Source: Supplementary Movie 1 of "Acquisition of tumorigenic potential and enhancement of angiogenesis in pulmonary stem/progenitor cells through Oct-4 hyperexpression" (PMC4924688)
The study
The authors isolate mouse pulmonary stem/progenitor cells carrying the surface marker CAR, overexpress the transcription factor Oct-4 in them with a retrovirus, grow cell clones (C1, E9, C7), and test these for tumour-related properties, including their relation to blood vessel formation.

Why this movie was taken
It is an in vitro tube formation assay in co-culture. Spheres grown from the C1 clone were labelled with calcein-AM (green) and mixed with SVEC4-10 mouse endothelial cells labelled with the tracer PKH26 (red). The mixture was seeded on Matrigel in a 35 mm dish, in medium with 2% serum and 5% Matrigel, and followed by time-lapse confocal microscopy for about 8 h. The grey layer appears to be transmitted light. The paper also mentions a Hoechst nuclear stain, but no separate colour for it is evident here. Single panel; the printed clock runs from 0.00 to 7.27 h over the 10 frames. Scale bar 100 µm. There is no control without spheres in this movie.

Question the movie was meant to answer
How are the endothelial cells and the C1 cells arranged relative to each other on Matrigel, and does this change over the hours of co-culture?

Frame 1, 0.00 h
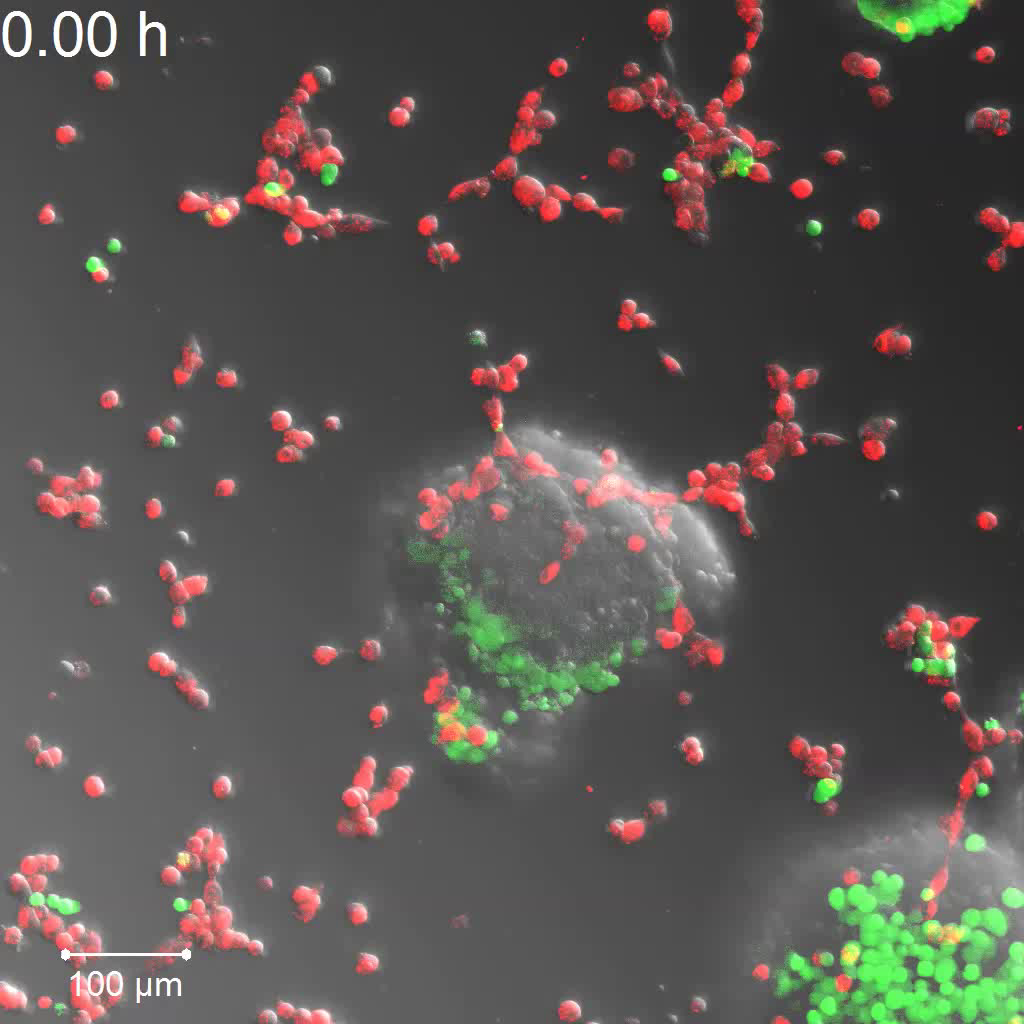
Two cell populations share a basement-membrane-like gel here: SVEC4-10 endothelial cells, marked in their membranes by PKH26, and spheres of the Oct-4-expressing C1 clone, whose living cells retain calcein after their esterases cleave it. On Matrigel, endothelial cells normally bind laminin through integrins, spread, pull on the gel and on each other, and join into cords within hours. The experiment asks whether C1 cells become part of that arrangement, and how the endothelial cells settle around the spheres.

Cord assembly has already begun at clock zero, so the clock probably starts some time after seeding. Many endothelial cells are still round and single or in small clumps, but others have elongated and joined into short, branched chains with tapered tips. Endothelial cells already lie over the upper part of the central sphere, and chains run from its edge into the surrounding gel; another chain reaches the sphere at lower right. A third sphere is cut by the upper edge of the field, with no cord on its visible part. Single C1 cells, probably shed from spheres, sit within several endothelial clusters. Calcein fills what is visible of the other two spheres' cells but marks only part of the central one, which could reflect the focal plane, uneven loading or loss of viability. Whether the endothelial cells were drawn to the spheres or simply landed there cannot be told from one frame.

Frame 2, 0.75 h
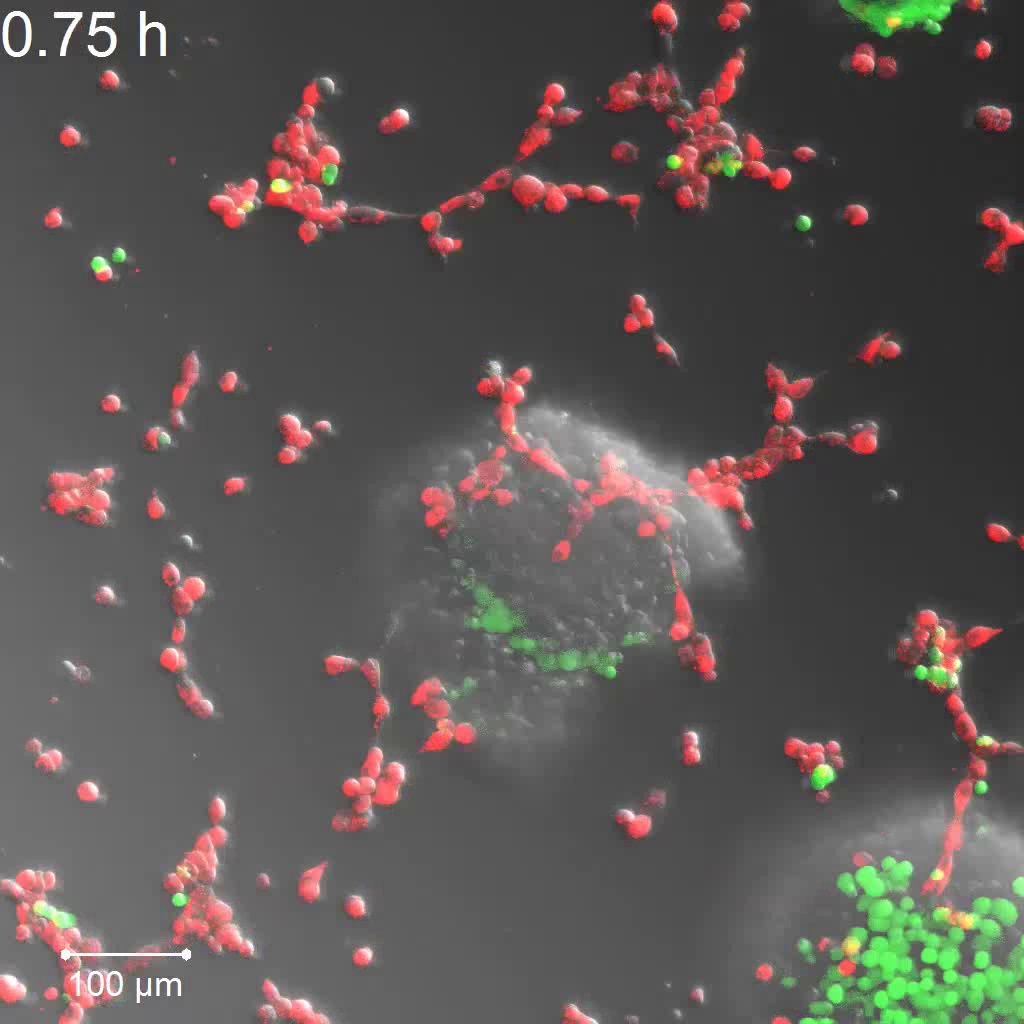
The endothelial cells are joining separate clusters into longer cords, and quickly, within 45 minutes. Above the central sphere, a tapered cell at the tip of one cluster has sent a thin process across the gap to a small clump, which now also meets the neighbouring chain, so three groups have become one. To the left of the sphere, separate clumps have likewise lined up end to end. Such bridging probably combines actin-driven protrusion, cadherin adhesion on contact and traction through the gel.

The same process runs on the central sphere: scattered endothelial cells over its upper part have linked into a branched strand continuous with the cord outside, and a stretched cell now ties the group at its right flank to that strand. Single C1 cells stay round and seem carried along with their clusters.

Calcein has shrunk in the central sphere but stays strong in the lower-right one, so uniform bleaching is unlikely; dye leakage, dying cells or a focal shift remain possible.

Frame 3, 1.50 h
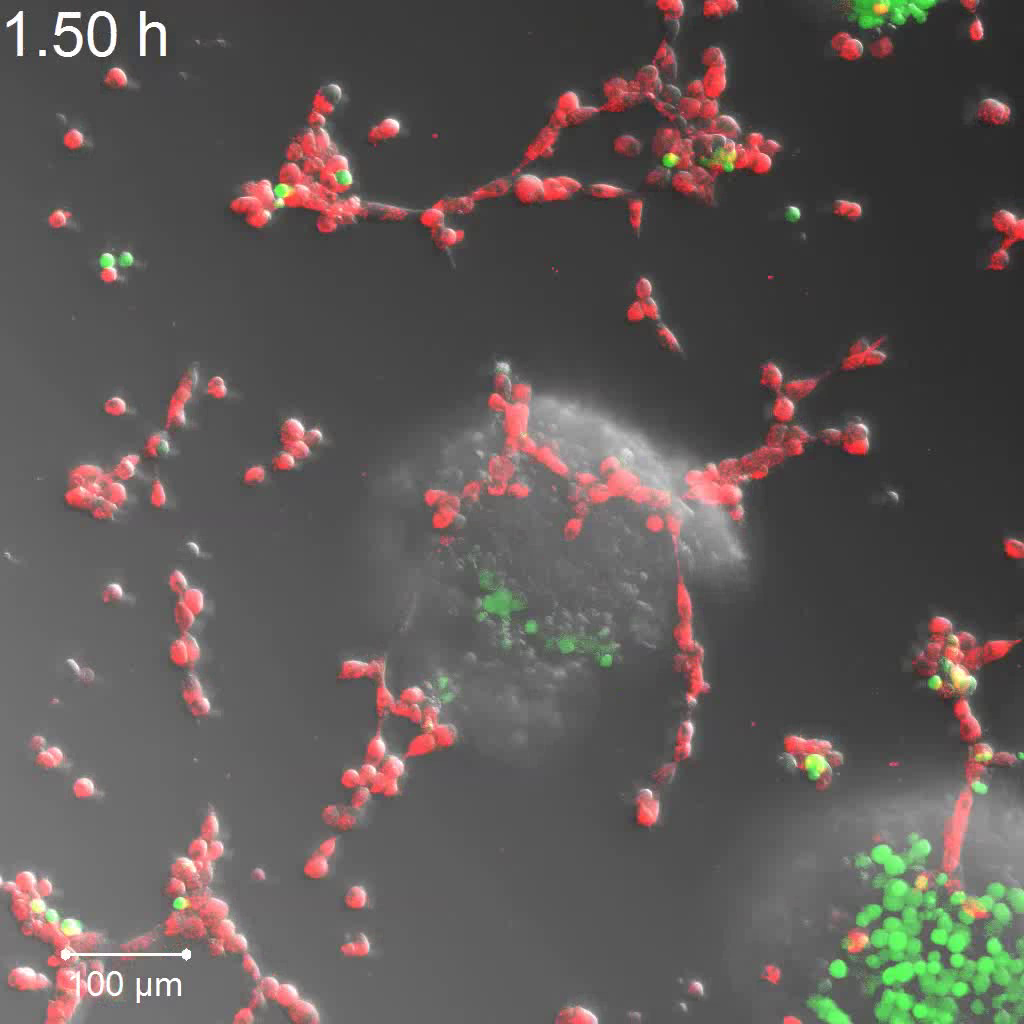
The endothelial cells go on merging clusters into a network, and the joined cords now appear to be under tension. Above the central sphere, a branch of the long cord has reached the upper-right cluster, so two large groups are continuous. The earlier thin bridge at the cord's other end has thickened, and the far side of its cluster has shifted roughly 15-20 µm toward it, as expected if actomyosin contraction takes up slack after contact.

Along the central sphere's right flank, the strand has extended more than 100 µm, apparently by linking small groups already lying in its path. Below the sphere, two neighbouring groups have fused and gained a trailing cell. At lower left, a separate chain has joined the nearby cluster end to end. Growth thus also occurs away from spheres, so these joins do not require contact with C1 cells, though secreted signals cannot be excluded.

C1 cells stay round within clusters, without forming cord segments. The central sphere's calcein-positive area has halved again, while the lower-right sphere has dimmed only modestly; the cause remains unclear.

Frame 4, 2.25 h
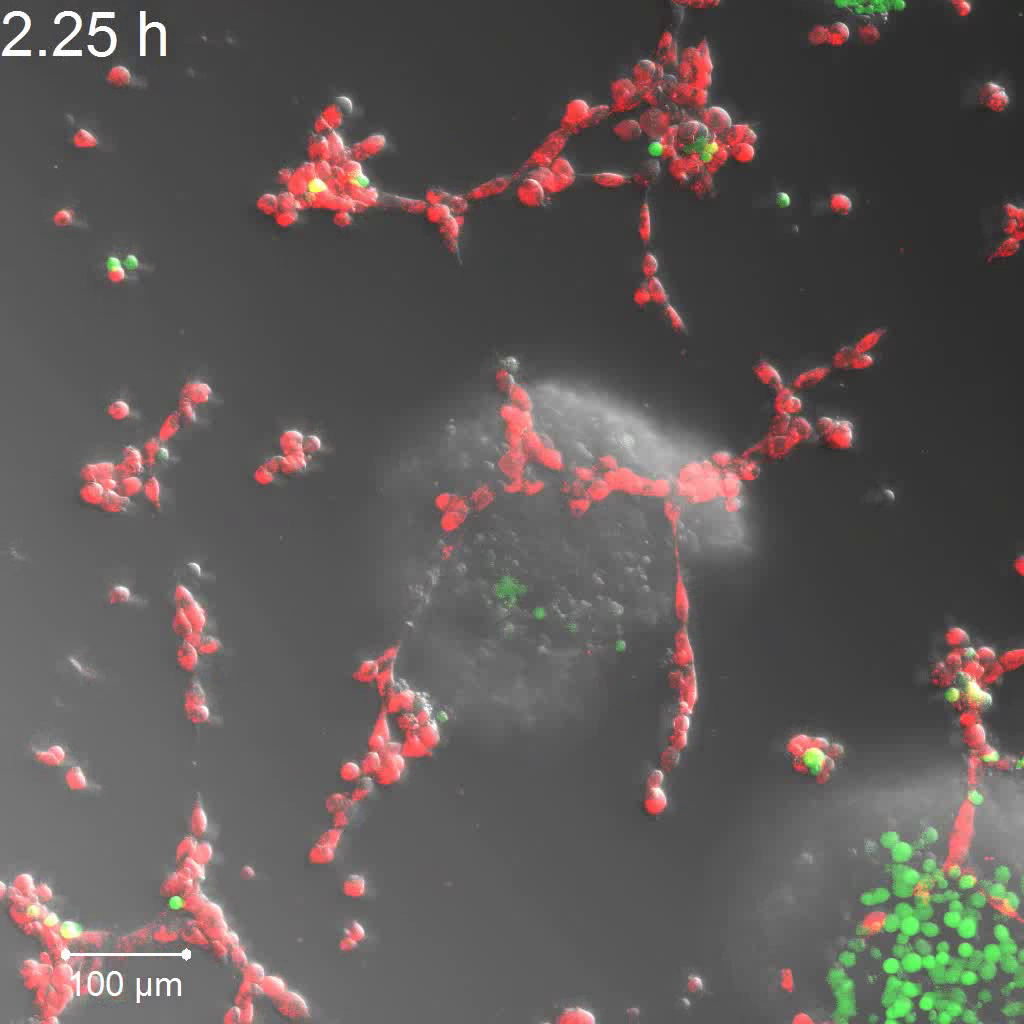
The endothelial cells keep extending the network by bridging gaps and then shortening the joined segments. The branch hanging from the upper cord has reached the separate four-cell group through a spindle-shaped cell, and that group has moved about 15-20 µm toward the cord. The upper-left cluster has also moved about 20 µm along its bridge, which supports contraction, and a nearby doublet has joined it. At lower left, a tip cell has elongated toward the chain above; a faint thread spans much of the gap, possibly a first contact.

Tension may also strain joins: on the central sphere, small gaps now interrupt the strand, although part of it could lie out of focus. Along the sphere's left flank, a thin line of weakly labelled cells seems to tie the lower group to the strand's left arm; their identity is uncertain.

Calcein has fallen sharply in the central sphere but persists in the lower-right one, pointing to a local cause such as dye leakage, death or focus. Isolated C1 cells remain round, without forming cord segments.

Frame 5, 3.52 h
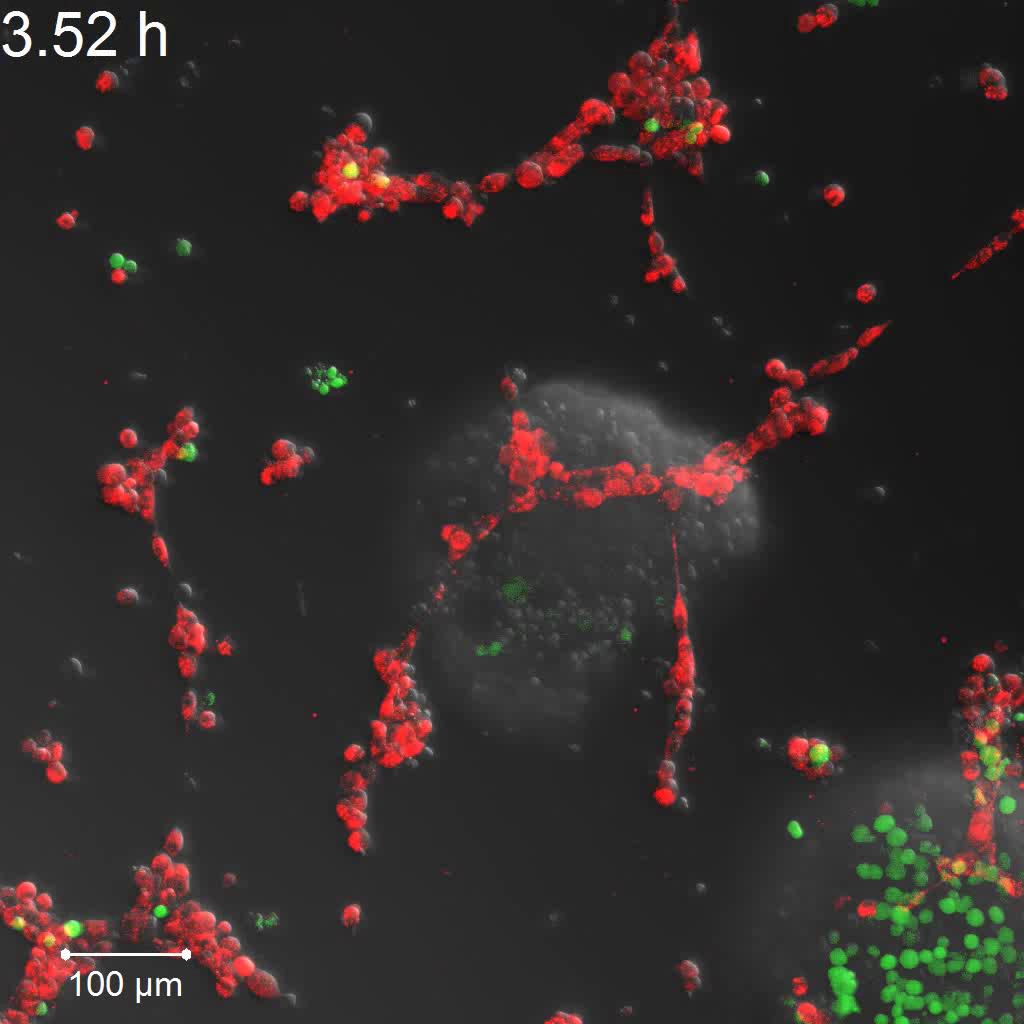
The endothelial cells now pull in more than they reach out: cords shorten and thicken over this longer interval of 1.27 h. The thin bridge to the upper-left cluster is now packed with cells, and that cluster has moved another 25 µm along it, at no faster a pace than before, so contraction has been running all along while new outgrowth wanes. The hanging branch has retracted about 30 µm toward its parent cord. On the central sphere, the gap between the strand's arms has closed, but at its upper end a cell has been left behind.

The pull seems to reach through the gel. An unattached, round C1 cell beside the upper-right cluster has moved about 25 µm toward it, and an unlabelled speck nearby has moved about 12 µm the same way. Endothelial cells on Matrigel are known to draw in matrix by actomyosin force as networks form [PMC6327038]; active crawling by the C1 cell is the alternative.

At left, a spindle-shaped cell now ties the upper group to the one below. The faint thread farther down has gone and its tip cell has drawn back. On the lower-right sphere, endothelial cells now form a branched cord across the surface with C1 cells among them. Several rounded C1 cells and one lumpy C1 clump have appeared in the gel, perhaps shed, drifted in or newly in focus; none has elongated.

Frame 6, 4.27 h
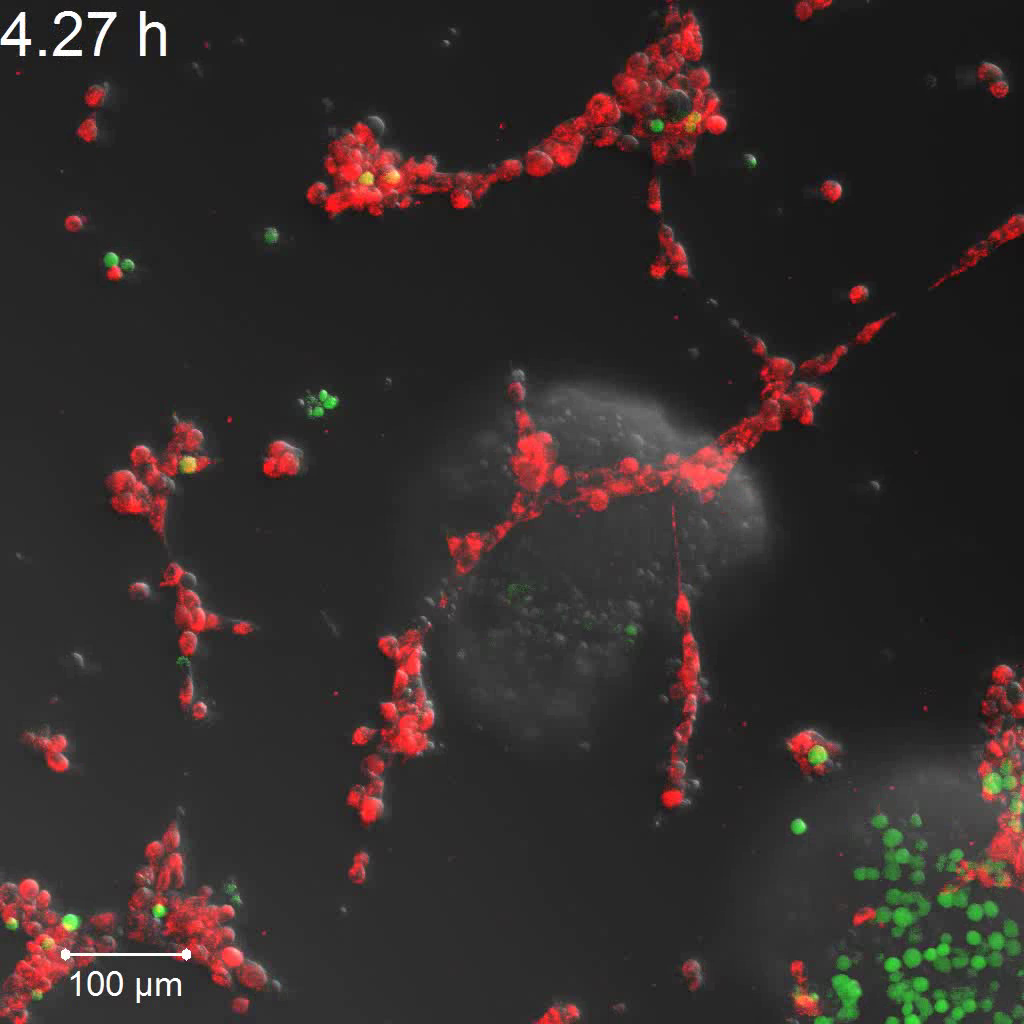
The endothelial cells are now closing the gaps between whole branches while still shortening the joined ones. Below the hanging branch, a cell from the central sphere's right-flank cluster has elongated toward it; the small bodies in the gap carry almost no PKH26 and already lay there before, so the two networks are facing each other but not yet linked. Two tapered tips at far right have narrowed their gap from about 65 to 35 µm, without contact; guidance through strained gel or secreted cues could explain such alignment.

Contraction shows best left of the sphere: the groups tied by the spindle cell have drawn closer, and a loose cell now forms a side arm. The left arm on the sphere has become continuous, but between it and the group below there are only small round bodies with little PKH26. That group's lower end has pulled up about 30 µm, with a single cell following.

The single C1 cell near the upper-right cluster has come another 15-20 µm closer, still round. One C1 cell in the left group now overlaps PKH26, which could be superposition or dye transfer rather than a change of identity. The third sphere has now slipped out of view at the upper edge. The central sphere's calcein has dwindled further.

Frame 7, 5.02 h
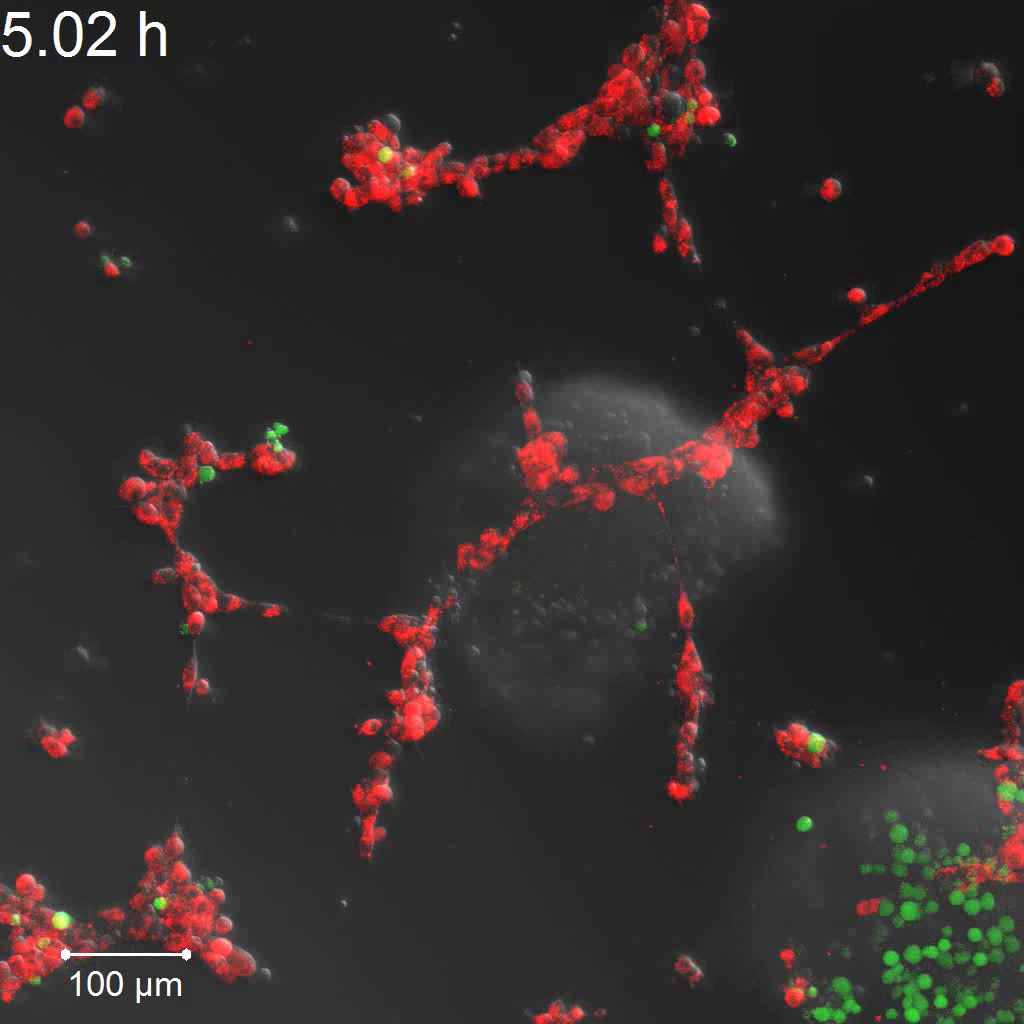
The endothelial cells are joining separate branches across wide gaps, then pulling the new joins tight. At far right, the two facing tips have met; the cord's outer end, previously beyond the field, has come at least 15-20 µm inward, as expected if tension spreads after contact. Below the hanging branch no join has formed: that branch has retracted another 10-20 µm, widening the gap to the cell that points at it.

Left of the sphere, the side arm has lengthened toward the left-flank group, which has put out a cell in its direction, but the two have not met. The thin sliver lying between them is unlabelled and was already loose in the gap before; it has turned to lie nearly along the line between the groups, perhaps because the gel there is being strained. The stray cell below the left-flank group has joined it.

A C1 clump has moved about 45 µm onto an endothelial clump that the left group has just captured; being pulled in or migrating could both explain this. The C1 cell overlapping PKH26 now shows calcein alone, favouring superposition over dye transfer. Some isolated C1 cells have dimmed, possibly from leakage, death or focus. None has elongated.

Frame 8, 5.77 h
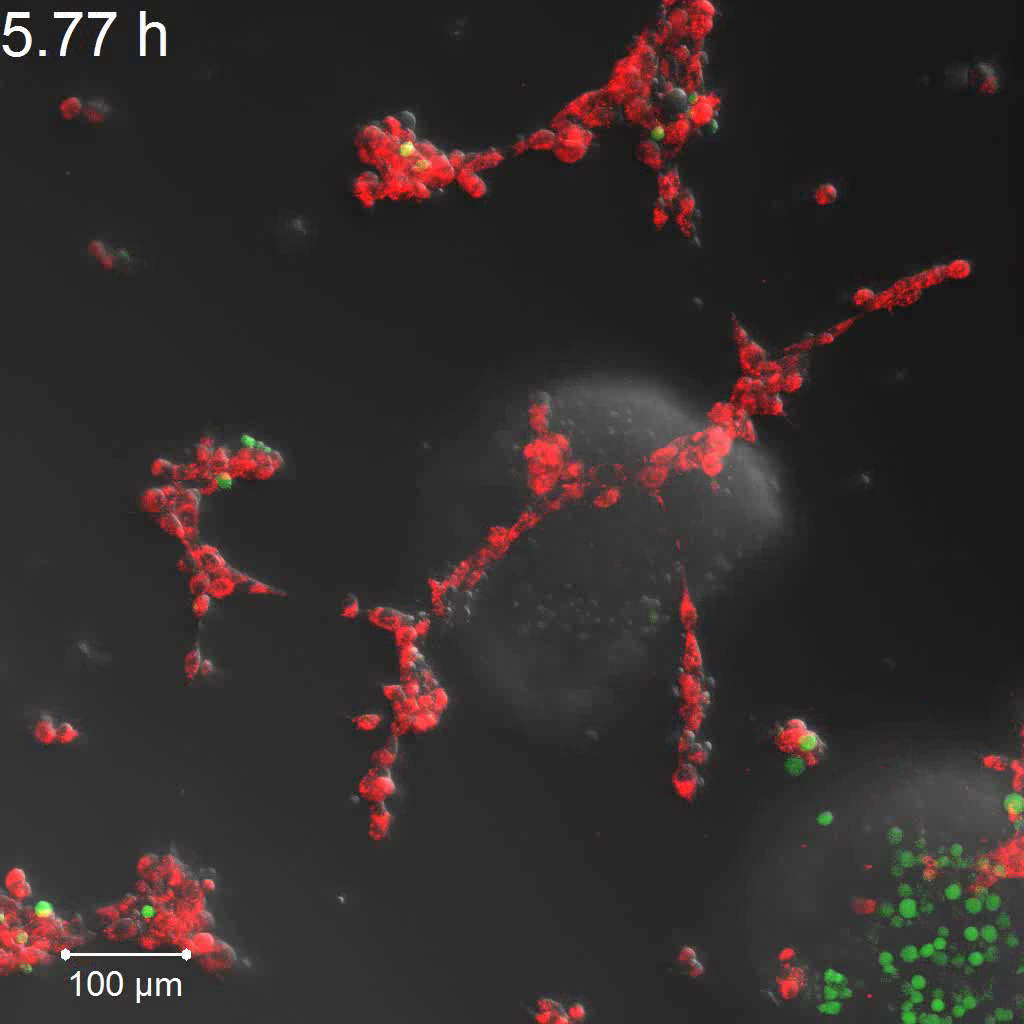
The endothelial cells are now mostly pulling in, and the cords they have joined shorten as units. The join at far right held: its outer tip has come in about 40 µm, a nearby single cell now sits on the cord, and the cord has thickened. The upper-left cluster has moved another 20 µm along its bridge, which has thinned in the middle as cells gather at either end. The sphere's left arm now reaches down almost to the left-flank group, across a stretch held before only by small, poorly labelled bodies.

Left of the sphere, the side arm ends in a tapered tip, and a cell now extends from the opposite group, narrowing the gap without contact. The fine strand to the cord below the sphere looks interrupted, without clear recoil, so breakage or weak label are both possible.

The single C1 cell that had been nearing the upper-right cluster has now reached its edge, still round, after covering roughly 100 µm since the start; it was probably drawn in through the gel, though it may have crawled. The C1 clump in the left group has been carried along and flattened against endothelial cells as that arm compacted. C1 cells thus join cords as rounded passengers without forming segments.

